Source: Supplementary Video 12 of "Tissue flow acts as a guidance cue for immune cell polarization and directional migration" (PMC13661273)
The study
The authors cut out the anterior ventral blood island region of stage-18 Xenopus laevis embryos, which contains ectoderm and the mesoderm that gives rise to embryonic myeloid (EM) cells, the first immune cells. They culture these explants on fibronectin-coated dishes, ectoderm facing up, and ask what directs EM cell movement.

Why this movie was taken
It tests two treatments side by side. Left, control explant; middle, heparanase, an enzyme that digests heparan sulfate, a sugar on many cell-surface proteins; right, pertussis toxin (PTX), used to inhibit GPCR signalling, a major chemotaxis pathway. Green marks labelled cells of the EM lineage, most likely by fluorescent dextran injected into the C1 blastomeres (the label is not stated for this movie); grey is the transmitted-light view of the explant. The printed clock runs from 0 to 670 min, about 5 min per frame. Scale bars 200 µm.

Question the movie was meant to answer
Does heparanase or PTX treatment change how EM cells move within the explant, in speed or in straightness of path, compared with control?

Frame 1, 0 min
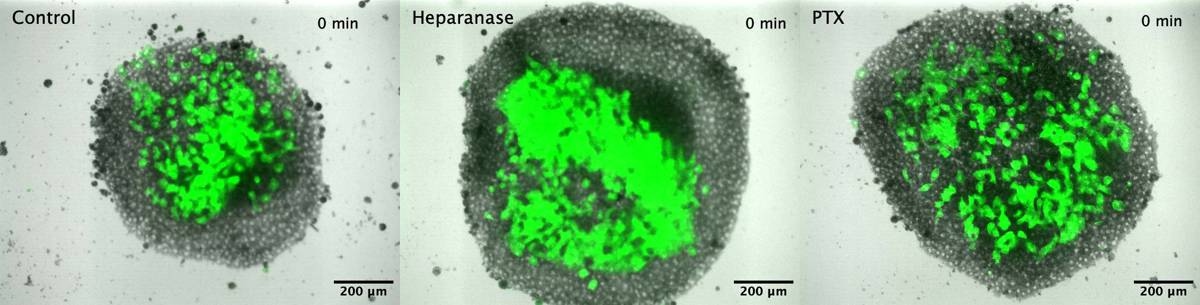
Embryonic myeloid (EM) cells arise in the anterior ventral mesoderm and, in the intact embryo, leave it as single migratory cells that spread through the tissues before the circulation is established (PMC13607135). In these explants they lie beneath the ectoderm, in a space bounded by epithelium and a fibronectin-coated dish. To crawl, they must turn actin-driven protrusions and adhesion into movement, while outside cues may set their direction. The treatments target two possible sources of guidance. Heparanase trims heparan sulfate, which on cell surfaces and in matrix can hold chemokines and growth factors and assist adhesion to fibronectin. PTX disables Gαi, the G protein that most chemokine receptors use.

At the start, labelled cells occupy mainly the interior, within a largely unlabelled rim. The control is the exception: its cells form a central cluster, but looser, dimmer ones already reach one margin. The heparanase explant has a dense band curving around a sparser pocket, its label too saturated to show cells or layers inside. The PTX explant has scattered clumps and single cells. Some PTX cells near the rim are already elongated, which suggests polarity or squeezing between neighbours but does not show movement. If the label is inherited dextran, it reports lineage, so some marked cells, including those at the control margin, may not be EM cells. These unequal starting densities could affect crowding and later dispersal independently of the drugs.

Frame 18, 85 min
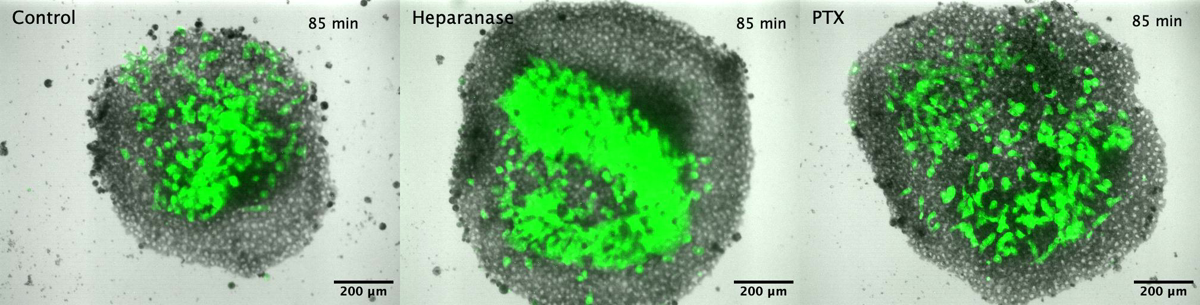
In this first hour and a half, the labelled cells mostly remodel their shapes and contacts, and none of the three populations disperses widely. In the PTX explant, a cell at the inner edge of the rim stretches into a thin spindle by 30 min and then stays almost in place, while a rounder neighbour becomes pointed without travelling. PTX-treated cells can therefore still change shape, presumably through actin remodelling. This does not tell us whether Gαi was needed for guidance, and the spindle's alignment with the rim may reflect confinement.

The heparanase population loosens locally: the gap beside its dense band widens, and separate cells become easier to see there, though most remain packed. Detachment and short-range crawling could do this, as could tissue rearrangement. The control cluster also persists, with limited reshuffling. The explant margins creep outward slightly, so some cell displacement may be passive. Cells may still be loosening contacts before dispersal, and no treatment difference in speed or straightness can be claimed yet.

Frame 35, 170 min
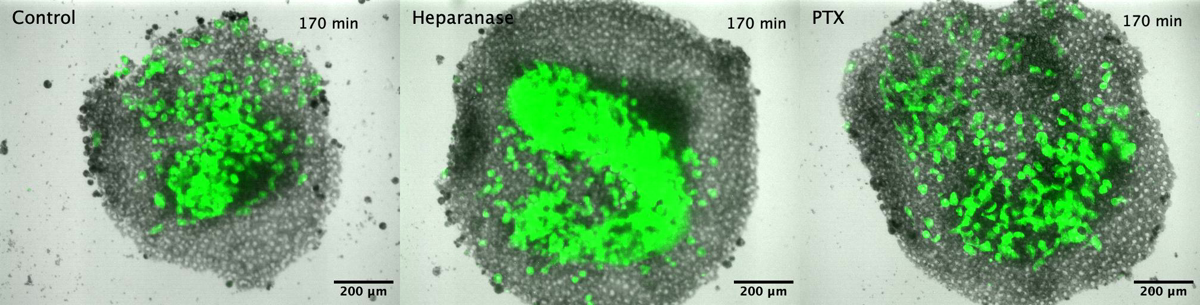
PTX-treated EM-lineage cells keep changing shape, and many now swap stretched outlines for compact ones. Near the rim, one spindle shortens from about 130 min and ends up against the neighbouring cluster by 155 min; at 170 min a short cell lies just rimward of that cluster, though its identity is uncertain. A second slender cell keeps its long shape and place, while the cell meeting it at its tip is lost from that contact by 130 min. Elongation is therefore reversible in some cells, probably through protrusion and rear contraction, and this does not require Gαi if PTX is fully active. Rounder cells could also be losing adhesion, preparing to divide or shifting in depth.

More discrete round cells also stand out in the control, so rounding is not specific to PTX. The heparanase band persists, with a smoother, more compact end and separate cells around it. The control core likewise persists as its tissue margin spreads. Local motility is clearest under PTX, but speed and straightness remain unresolved.

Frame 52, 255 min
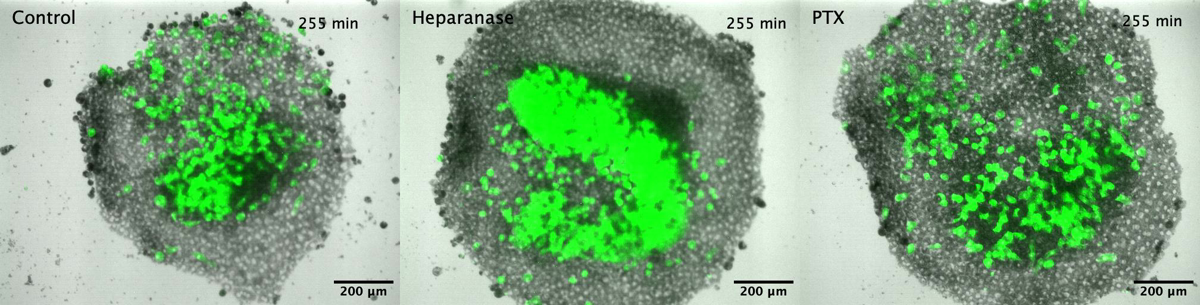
EM-lineage cells now break contacts and separate into individuals, and this proceeds under PTX as well. Near the rim of the PTX explant, three cells that began as a touching row pull apart by 200 min, partly rejoin around 225 min, and end separated but only slightly displaced. At another stretch of rim, the short cell beside a cluster stretches into a spindle by about 180–190 min, stays tethered to the cluster's edge by its rear tip for about an hour, and lets go at about 250 min. Release of the rear therefore seems to be the slow step for this cell. Contact loss and short crawling steps do not require Gαi if the toxin is fully active, though local tissue stretching could contribute.

The control also loosens: its core becomes less crowded, and roughly 60 labelled cells now lie beyond its starting area, against fewer than 10 at 0 min, some carried there by the spreading tissue. The heparanase band keeps its overall shape, but cells do leave it: roughly 30 separate cells stand outside its starting area on several sides, against about 5 at first. Crowding may be holding most of its cells back, so the band's persistence cannot yet be attributed to heparan sulfate loss. Speed and straightness remain unresolved.

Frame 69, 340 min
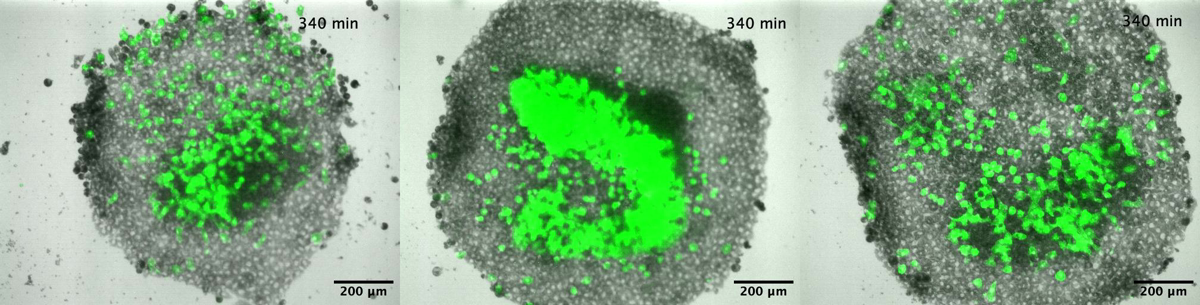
Some PTX-treated EM-lineage cells now crawl persistently, the clearest translocation so far. Near the rim, two neighbouring cells advance steadily outward alongside each other, covering roughly 110 µm by 340 min. A third cell that began beside them shifts well under half as far, close to the outward movement of the tissue edge, so spreading alone does not explain the pair's advance. Other cells farther inside stretch or round up almost in place. Gαi activity therefore seems dispensable for this travel if the toxin is fully active. Crowding, contact repulsion or local adhesion could steer the pair, and two cells do not give a population's speed or straightness.

Control cells spread more evenly between their thinning core and the margin that carried labelled cells from the start, suggesting continuing dispersal, although those at the edge need not have come from the core. Under heparanase, a few more separate cells appear on the rimward side of the band, but most of it stays packed. That contrast could reflect impaired movement, but the band was denser from the start, so retention by neighbours remains equally plausible.

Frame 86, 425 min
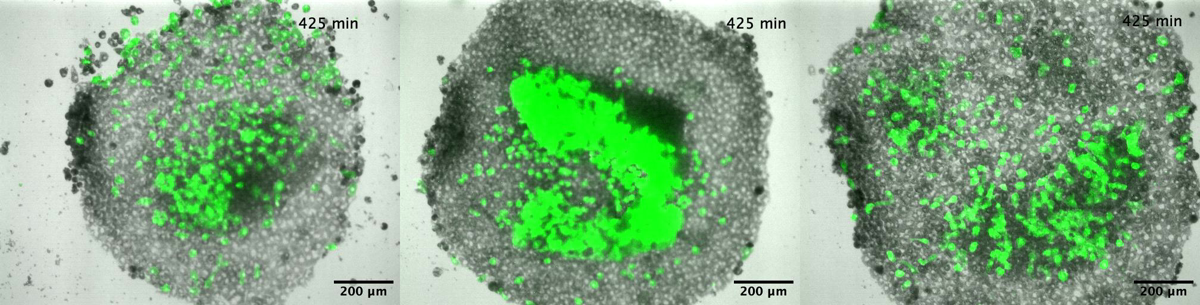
EM-lineage cells now leave small groups one at a time, most clearly under PTX. Near the rim, the leading cell of a three-cell row breaks away and travels roughly 150 µm toward the edge, fastest up to about 380 min, then slowing, while its two rowmates stay almost in place. Farther inside, a column of touching round cells holds until 395 min and has broken up by 410 min, as thin spindles appear along the clump's edge. Neighbours in the same tissue therefore behave differently, so this is active crawling. It strengthens the case that Gαi is dispensable for motility if PTX is fully active.

Control cells spread out of a thinning core, and some now occupy the formerly sparse opposite margin, so dispersal is not only one-sided. The tissue along the first margin frays, so labelled cells there may be shed rather than migrating out. The heparanase band opens internal gaps and releases a few more cells but stays largely packed; density still confounds that difference.

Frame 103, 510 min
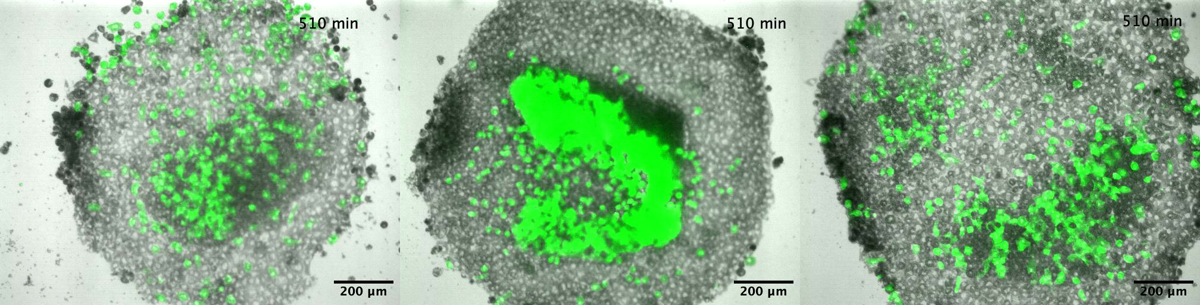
Control EM-lineage cells now crawl outward one at a time as well, giving the PTX explant a useful comparison. One control cell runs almost straight toward the dark margin, covering roughly 95 µm by 470 min, then slows once it enters that dense tissue, gaining only about 30 µm more by 510 min. The edge itself advances about 45 µm, so this is mostly active migration. Crowded rim cells may obstruct it. A touching pair nearby comes apart at about 460 min. Both partners round up and stay near each other, and only from about 495 min does one stretch and head outward, while the other moves little more than the spreading tissue. Contact repulsion could separate them, but the half-hour delay before the run suggests unequal motility at least as strongly.

This resembles the runs and splits seen under PTX, so no loss of motility is evident there. The PTX cluster near one margin also thins further. Under heparanase, the band fragments at its inner side and more single cells fill the central gap, so these cells can detach, yet most remain packed. Population speed and straightness still need tracking.

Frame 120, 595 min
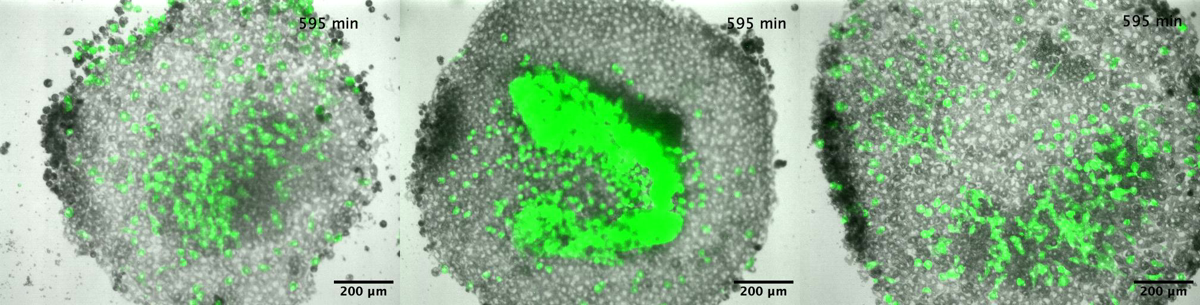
Control EM-lineage cells keep crawling outward individually, but near the margin their progress depends on local surroundings. One cell gains roughly 75 µm between 540 and 595 min, reaching a spindle ahead of it, which advances about 45 µm, no more than the spreading edge, and then shortens. A third cell close behind barely moves. This loose file could reflect following along a shared path, but it breaks up too soon to show a leader. Labelled cells already in the dense rim move mostly with the tissue, supporting obstruction there. Farther in, several cells form a touching chain and separate again by 580 min, so contacts are transient.

PTX-treated cells also continue to spread into thin, branching strands with gaps between them, so rearrangement clearly persists. Under heparanase, separate cells remain around the band, while the end of its lower arm is a smooth, rounded lobe, as if its cells were cohering. That explant's margin still advances, by up to about 35 µm on one side against about 50 µm in the control, but less on the other. Slower spreading could contribute to cell retention, alongside crowding; speed and straightness still require tracks.

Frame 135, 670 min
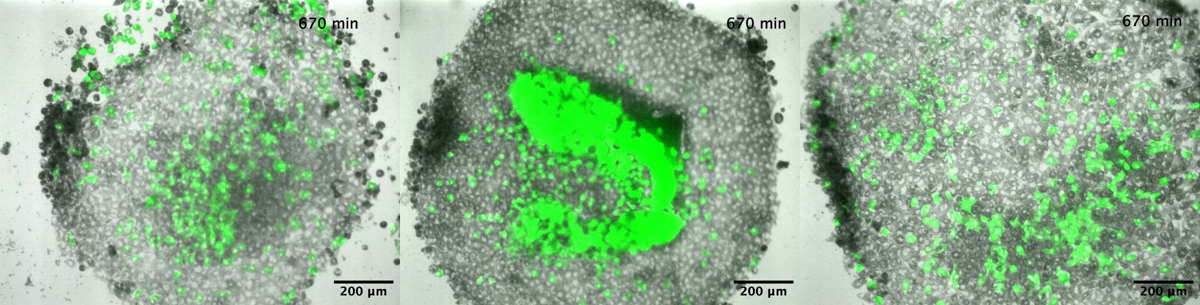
PTX-treated EM-lineage cells still polarise, crawl and split apart at the end of the recording. Near the rim, two touching cells separate after 630 min: one travels roughly 100 µm outward between 610 and 670 min, while its partner advances less and slips slightly back. A nearby group is almost stationary until 620 min, then several cells stretch into spindles aimed outward, and the foremost reach the dense rim's inner border. This late burst argues against a simple loss of motility if Gαi is inhibited. Contact repulsion or freer space ahead could help bias the moves.

Control cells in the core become more evenly spaced, but the fraying margin sheds more labelled cells, so those losses are not clean evidence of migration. Under heparanase, the sparser part of the lower arm loosens into discrete cells, while its rounded end and the main band stay packed. Release therefore continues without obvious arrest. By eye, neither treatment abolishes movement; subtler effects on speed or straightness need tracks, with starting density taken into account.

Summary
Embryonic myeloid (EM) lineage cells begin in crowded interior groups, loosen their contacts and crawl out as individuals beneath a spreading epithelium. Until about 170 min they mostly round up, stretch and reshuffle locally. From 170 to 255 min, groups split in the control and PTX explants, and about 30 separate cells come to lie outside the heparanase band's starting area. PTX-treated cells make clear outward runs of about 110–150 µm by 340–425 min. Control cells make similar runs, clearest at 425–510 min, and slow on entering the dense rim. Neighbours in the same tissue often behave differently, so tissue spreading alone cannot explain these runs. By 670 min the control core has opened into spaced single cells and PTX clumps have become loose strands and singles. The heparanase band has opened gaps and released more cells, but much of it stays packed. Movement probably combines active crawling, changing contacts and passive carriage by the expanding explant, with obstruction limiting some cells.

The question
The movie answers this partly. Tracking well-separated cells after 170 min, and subtracting tissue movement, gives median speeds of about 0.6 µm/min in control and PTX and 0.34 µm/min under heparanase. Straightness over an hour is similar in all three (0.71–0.76). PTX therefore has no clear effect here. If the toxin was active, Gαi signalling is not essential for crawling. Heparanase-treated cells still detach and travel as straight, but are slower in this explant. That cannot be assigned to heparan sulfate loss: the explant was much denser at 0 min, and an untreated explant with a similarly dense mass (Supplementary Video 10), tracked the same way, gave only about 0.4 µm/min and also kept its mass for over 10 h. One explant per condition, automatic tracks that lose some fast or crowded cells, and no proof of drug activity cannot establish either an effect or equivalence.

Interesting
1. Cell dispersal may be linked to tissue flattening. The dark, probably thick tissue beside the control core fades as cells spread, whereas a sharply bounded dark patch persists beside the heparanase band. Thick tissue might hold cells in stacked layers, or dispersal might itself thin it. However, the control explant in Supplementary Video 13 keeps a dense, dark core to about 15 h while many cells disperse through its widely spread tissue. Confidence is low to moderate for the association, low for cause. Confocal depth imaging of density-matched explants, with spreading blocked, would test this.

2. Touching PTX-treated cells sometimes separate, with one running outward while its partner lags or slips back (610–670 min); a control pair also splits at about 460 min, but its run starts half an hour later. Contact repulsion disperses Drosophila hemocytes (PMC4398973) and could help here without Gαi. Confidence is low to moderate. Tracking velocities before and after collisions, against isolated cells, and perturbing candidate repulsion receptors would test it.

3. The control's fraying margin sheds labelled cells from about 360–380 min, conspicuously by 670 min. Labelled cells lay at that margin from the start, so they could be migrating EM cells or other C1 descendants lost with damaged tissue. Confidence is high for shedding, low for identity. A myeloid reporter with a death dye would distinguish them.

